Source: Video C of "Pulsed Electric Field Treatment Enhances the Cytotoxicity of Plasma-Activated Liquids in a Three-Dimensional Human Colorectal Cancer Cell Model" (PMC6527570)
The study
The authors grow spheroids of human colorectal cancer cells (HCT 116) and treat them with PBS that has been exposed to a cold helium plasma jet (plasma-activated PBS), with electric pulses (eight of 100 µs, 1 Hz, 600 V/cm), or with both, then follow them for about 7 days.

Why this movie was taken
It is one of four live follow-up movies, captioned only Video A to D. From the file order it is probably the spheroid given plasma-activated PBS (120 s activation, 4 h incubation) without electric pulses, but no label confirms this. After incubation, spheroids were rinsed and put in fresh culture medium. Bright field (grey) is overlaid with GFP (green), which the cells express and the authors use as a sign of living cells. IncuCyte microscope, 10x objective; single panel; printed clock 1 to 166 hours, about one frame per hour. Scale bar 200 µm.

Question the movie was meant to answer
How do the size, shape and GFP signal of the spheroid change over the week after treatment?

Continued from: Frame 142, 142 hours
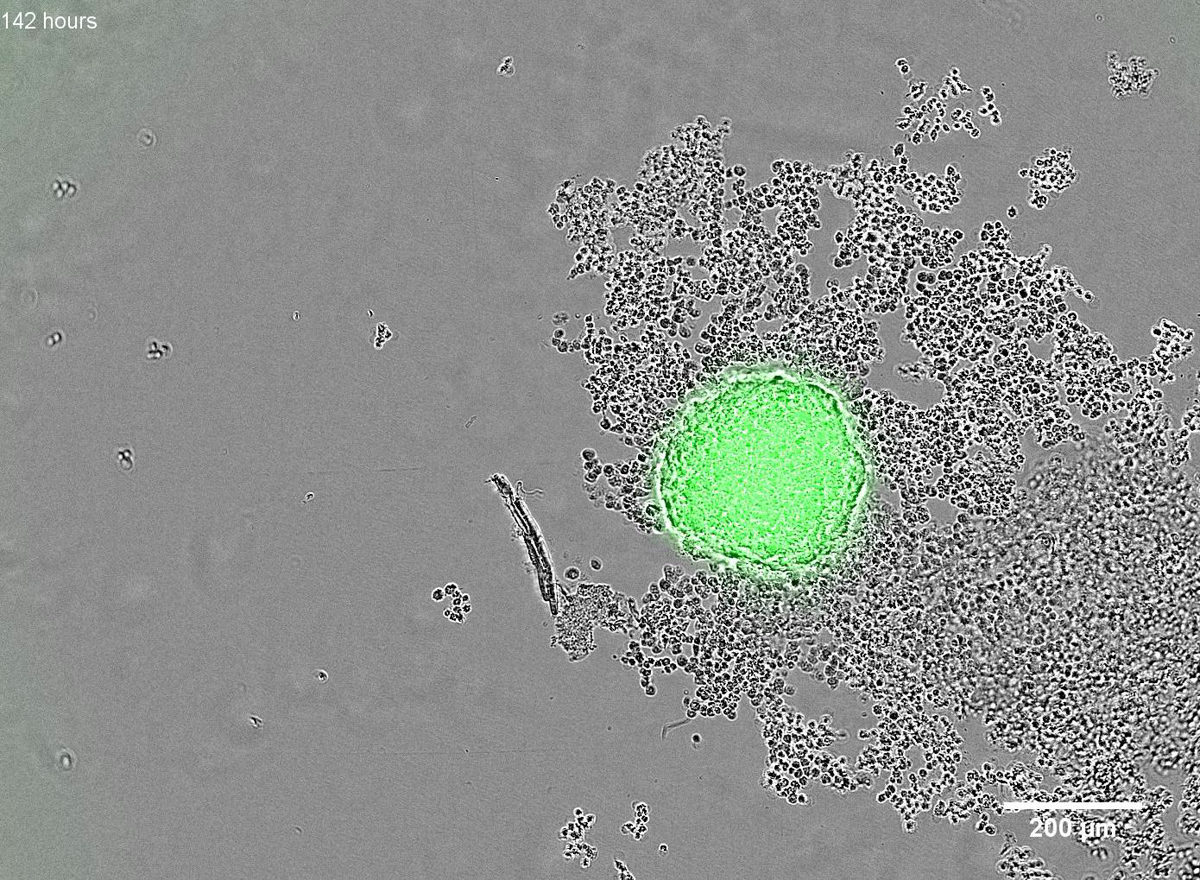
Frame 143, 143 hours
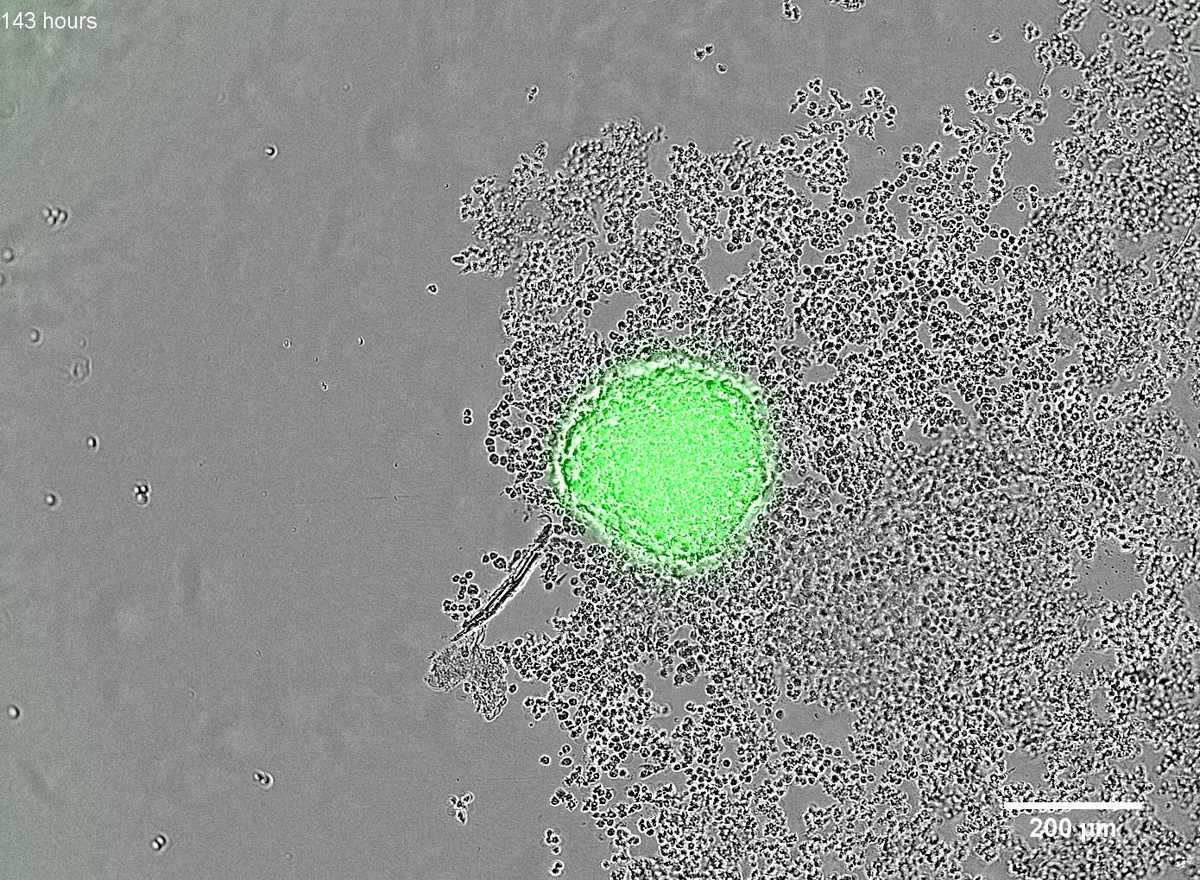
The living core stays whole while the dead shell keeps dispersing around it. Rounded, GFP-negative cells spread into a broader, looser sheet and the thick heap flattens. Both core and nearby dead cells move roughly 100-150 µm toward the open side of the well, and a loose rod swings round with them. Such a shared shift within an hour points to residual flow, plate movement or slumping of the heap rather than migration, though part may be repositioning of the view. The core is evidently not firmly anchored to the well.

Its outline becomes more faceted, perhaps because it rolled and shows a different profile. Its edge remains continuous and GFP stays bright throughout, so junctions between survivors again withstand the disturbance. Its width is about 300-310 µm, too little changed to claim growth. Loose dead cells now lie along the flank I described as facing open medium, but they probably hinder nutrient access less than the former compact shell.

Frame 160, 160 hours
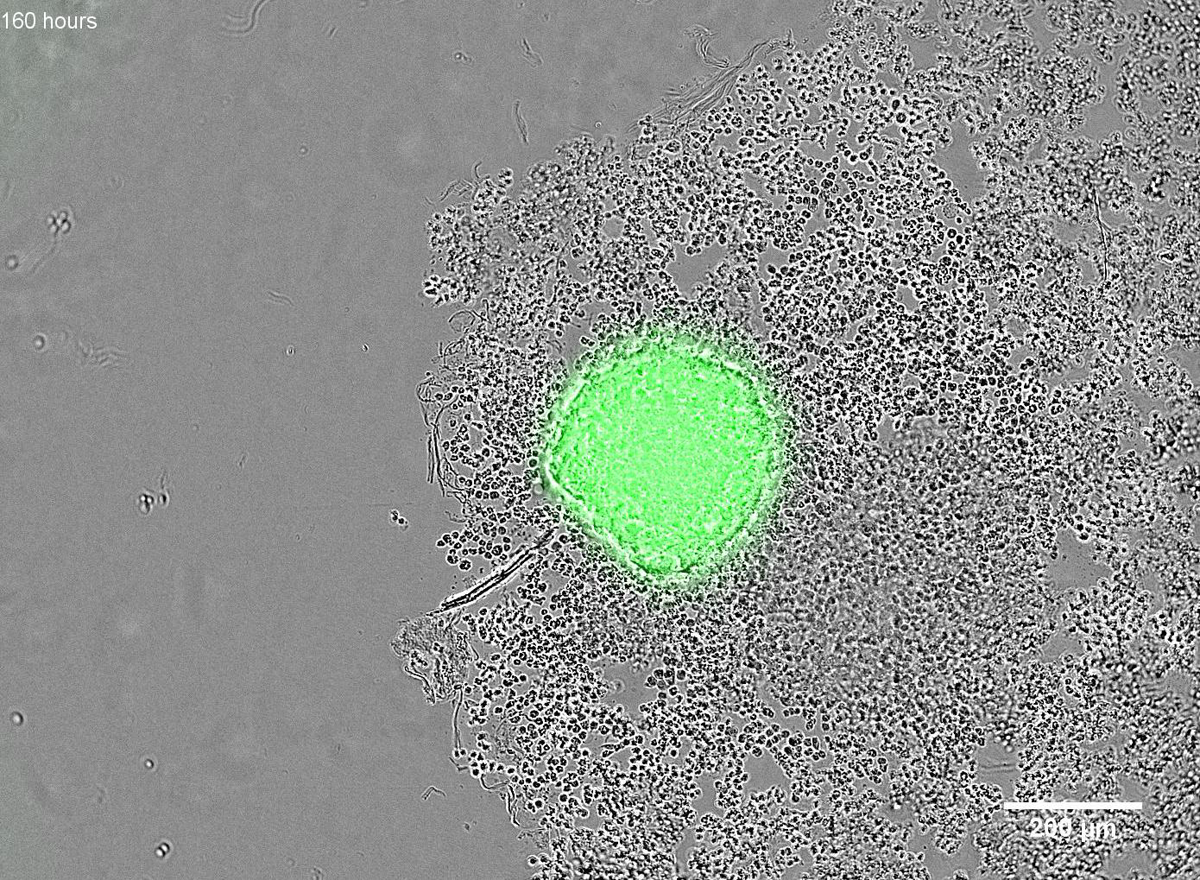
The living core is growing again as a compact tumour spheroid, now with the dead shell reduced to loose cells around it. Its sharp edge moves outward on every side, from roughly 290-300 to about 340 µm across, gradually rather than in a jump. If it is roughly spherical, that means about 55-60% more volume in 17 hours, a doubling time near 26 hours and similar to the rate before the shell broke. Fresh medium and better exposure have therefore not clearly accelerated growth. Arrested cells may persist inside, or diffusion may begin to limit the centre, but the very bright GFP hides the interior.

One flank stays flattened between two corners, so growth or cell contraction is uneven. No GFP-positive cells leave the edge, consistent with strong cohesion and little attachment to the well.

The dead cells settle into a broader, denser sheet, mostly early, and remain GFP-negative. Filaments reappear after several hours and collect along its border; this recurrence after the probable medium change leaves crystals, shed material or contamination possible.

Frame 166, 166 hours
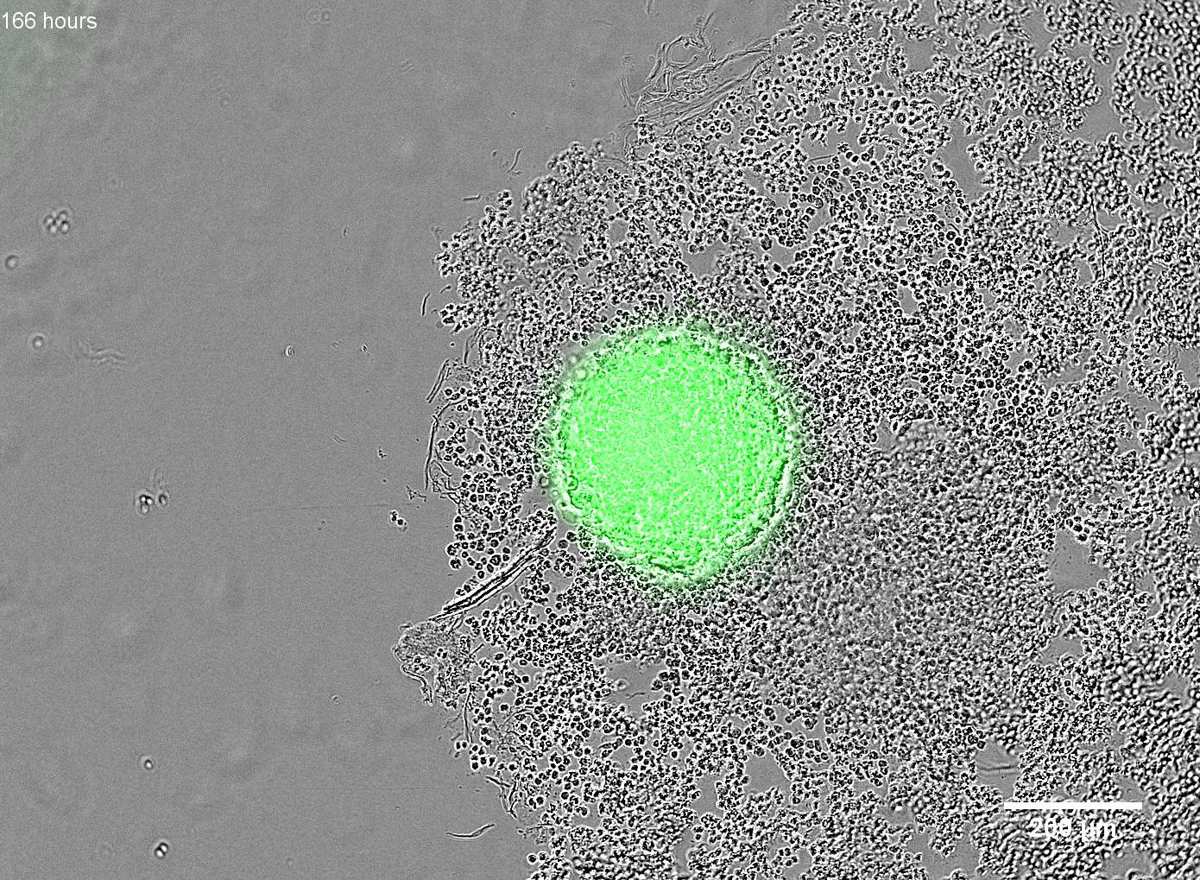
The surviving core is becoming rounder as it keeps growing slowly. Its flattened flank fills out and the left corner retracts by about 10 µm, while the opposite side advances by some 20 µm. Cell division, cohesion and cortical tension could together produce this rounding, although slight rolling and hour-to-hour focus changes also alter the outline. Its width rises by only about 3-4%, to roughly 350 µm, near the measurement limit; if real, that is roughly 10% more volume in six hours, a little less than the preceding rate predicts but not clearly a slowdown.

The dead cells beside it barely move and stay GFP-negative, so they have not recovered, and no living cells leave the core. Filaments gather into a larger mat at the sheet's border, their origin still unknown.

Over the week, most of this spheroid lost GFP and fell apart within about ten hours, but deep survivors rebuilt a smaller, cohesive one. The treatment, if it was plasma-activated PBS alone, probably killed extensively without eradicating the deep cells.

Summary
HCT 116 cells in a spheroid are bound by junctions and supplied only from the surface, so oxidants in the bathing fluid should injure outer cells most. For 1-4 hours, probably during incubation, the spheroid stays whole, about 545-580 µm wide, while GFP saturates its interior. At 5 hours, probably when it is rinsed into fresh medium, the outer cells round up and lose cohesion. By 7-11 hours most of the mass has lost GFP, probably through leaking membranes, and lies loosened across about 1 mm.

Deep cells keep a small GFP signal, which drifts to a low at about 40-44 hours and then rises. From 53 to 95 hours its total roughly triples while its half-maximum width grows only from about 150 to 175 µm; by 141 hours it is near 290 µm, as a textured, cohesive core emerges within a GFP-negative, probably dead shell. At 142 hours the shell scatters within an hour, probably during a medium change, while the core stays intact. By 166 hours this new spheroid is about 350 µm across and rounder.

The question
The GFP-positive spheroid first disintegrates, then a smaller one regrows. A compact ball (1 hour) becomes a broad, ragged mass with only a central glow (7 hours). The glow brightens and enlarges within the shell (74, 141 hours) and ends as a bright, round spheroid among loose GFP-negative cells (166 hours). Its final volume is roughly a quarter to a third of the original, if both are spherical.

The companion movies, also unlabelled, help with cause. At 5 and 142 hours all four wells show the same medium haze and changed debris, so both disturbances are handling. Yet two spheroids (A and B) only loosen slightly, stay bright and grow larger, while D loses all visible GFP by about 11-15 hours and none returns. Handling alone therefore does not explain the collapse here. In related work, plasma-activated PBS (120 s, 4 h) kills the outer cells of HCT 116 spheroids and removes about 55% of their area in a day, after which they regrow (PMC7140060); the loss here is heavier. The treatment of this movie remains unconfirmed, each condition shown is one spheroid, saturation hides the interior, and GFP loss without a death dye does not prove death cell by cell.

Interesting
1. Survivors come from deep tissue, whereas the GFP-positive rim patches nearly vanish by 9 hours and the last spot by 36 hours. Outer cells may consume the peroxide: in HCT 116 spheroids, plasma-activated medium damages DNA mainly in the outermost layers, and catalase prevents this, though some growth inhibition remains (PMC4761900). Alternatively, quiescent, hypoxic inner cells may tolerate it better. Deep survival is fairly certain; its cause is not. Peroxide sensors, catalase inhibition and hypoxia or EdU labelling before treatment would separate these.

2. Regrowth is fairly brisk. From 53 to 166 hours the half-maximum width rises about 2.4-fold, or nearly four volume doublings at some 30 hours each; the sharp-edged core at 143-166 hours gives about 28 hours. Monolayer HCT 116 cells double in about 19 hours (PMC6218095), while the larger, intact spheroid of movie A takes about 95 hours (32-166 hours). A small core, with most cells close to oxygen, could explain the difference, so lasting arrest need not be widespread. Confidence is moderate, because early widths come from a blurred glow. EdU, γH2AX and cleaved caspase-3 in sections, beside untreated spheroids of equal size, would test it.

3. The core stays cohesive at 142 hours while the shell scatters, and no living cells visibly invade the debris. Survivors may have rebuilt E-cadherin junctions, or never lost them; I am unsure which. E-cadherin imaging through the collapse and blocking antibodies during regrowth would tell.

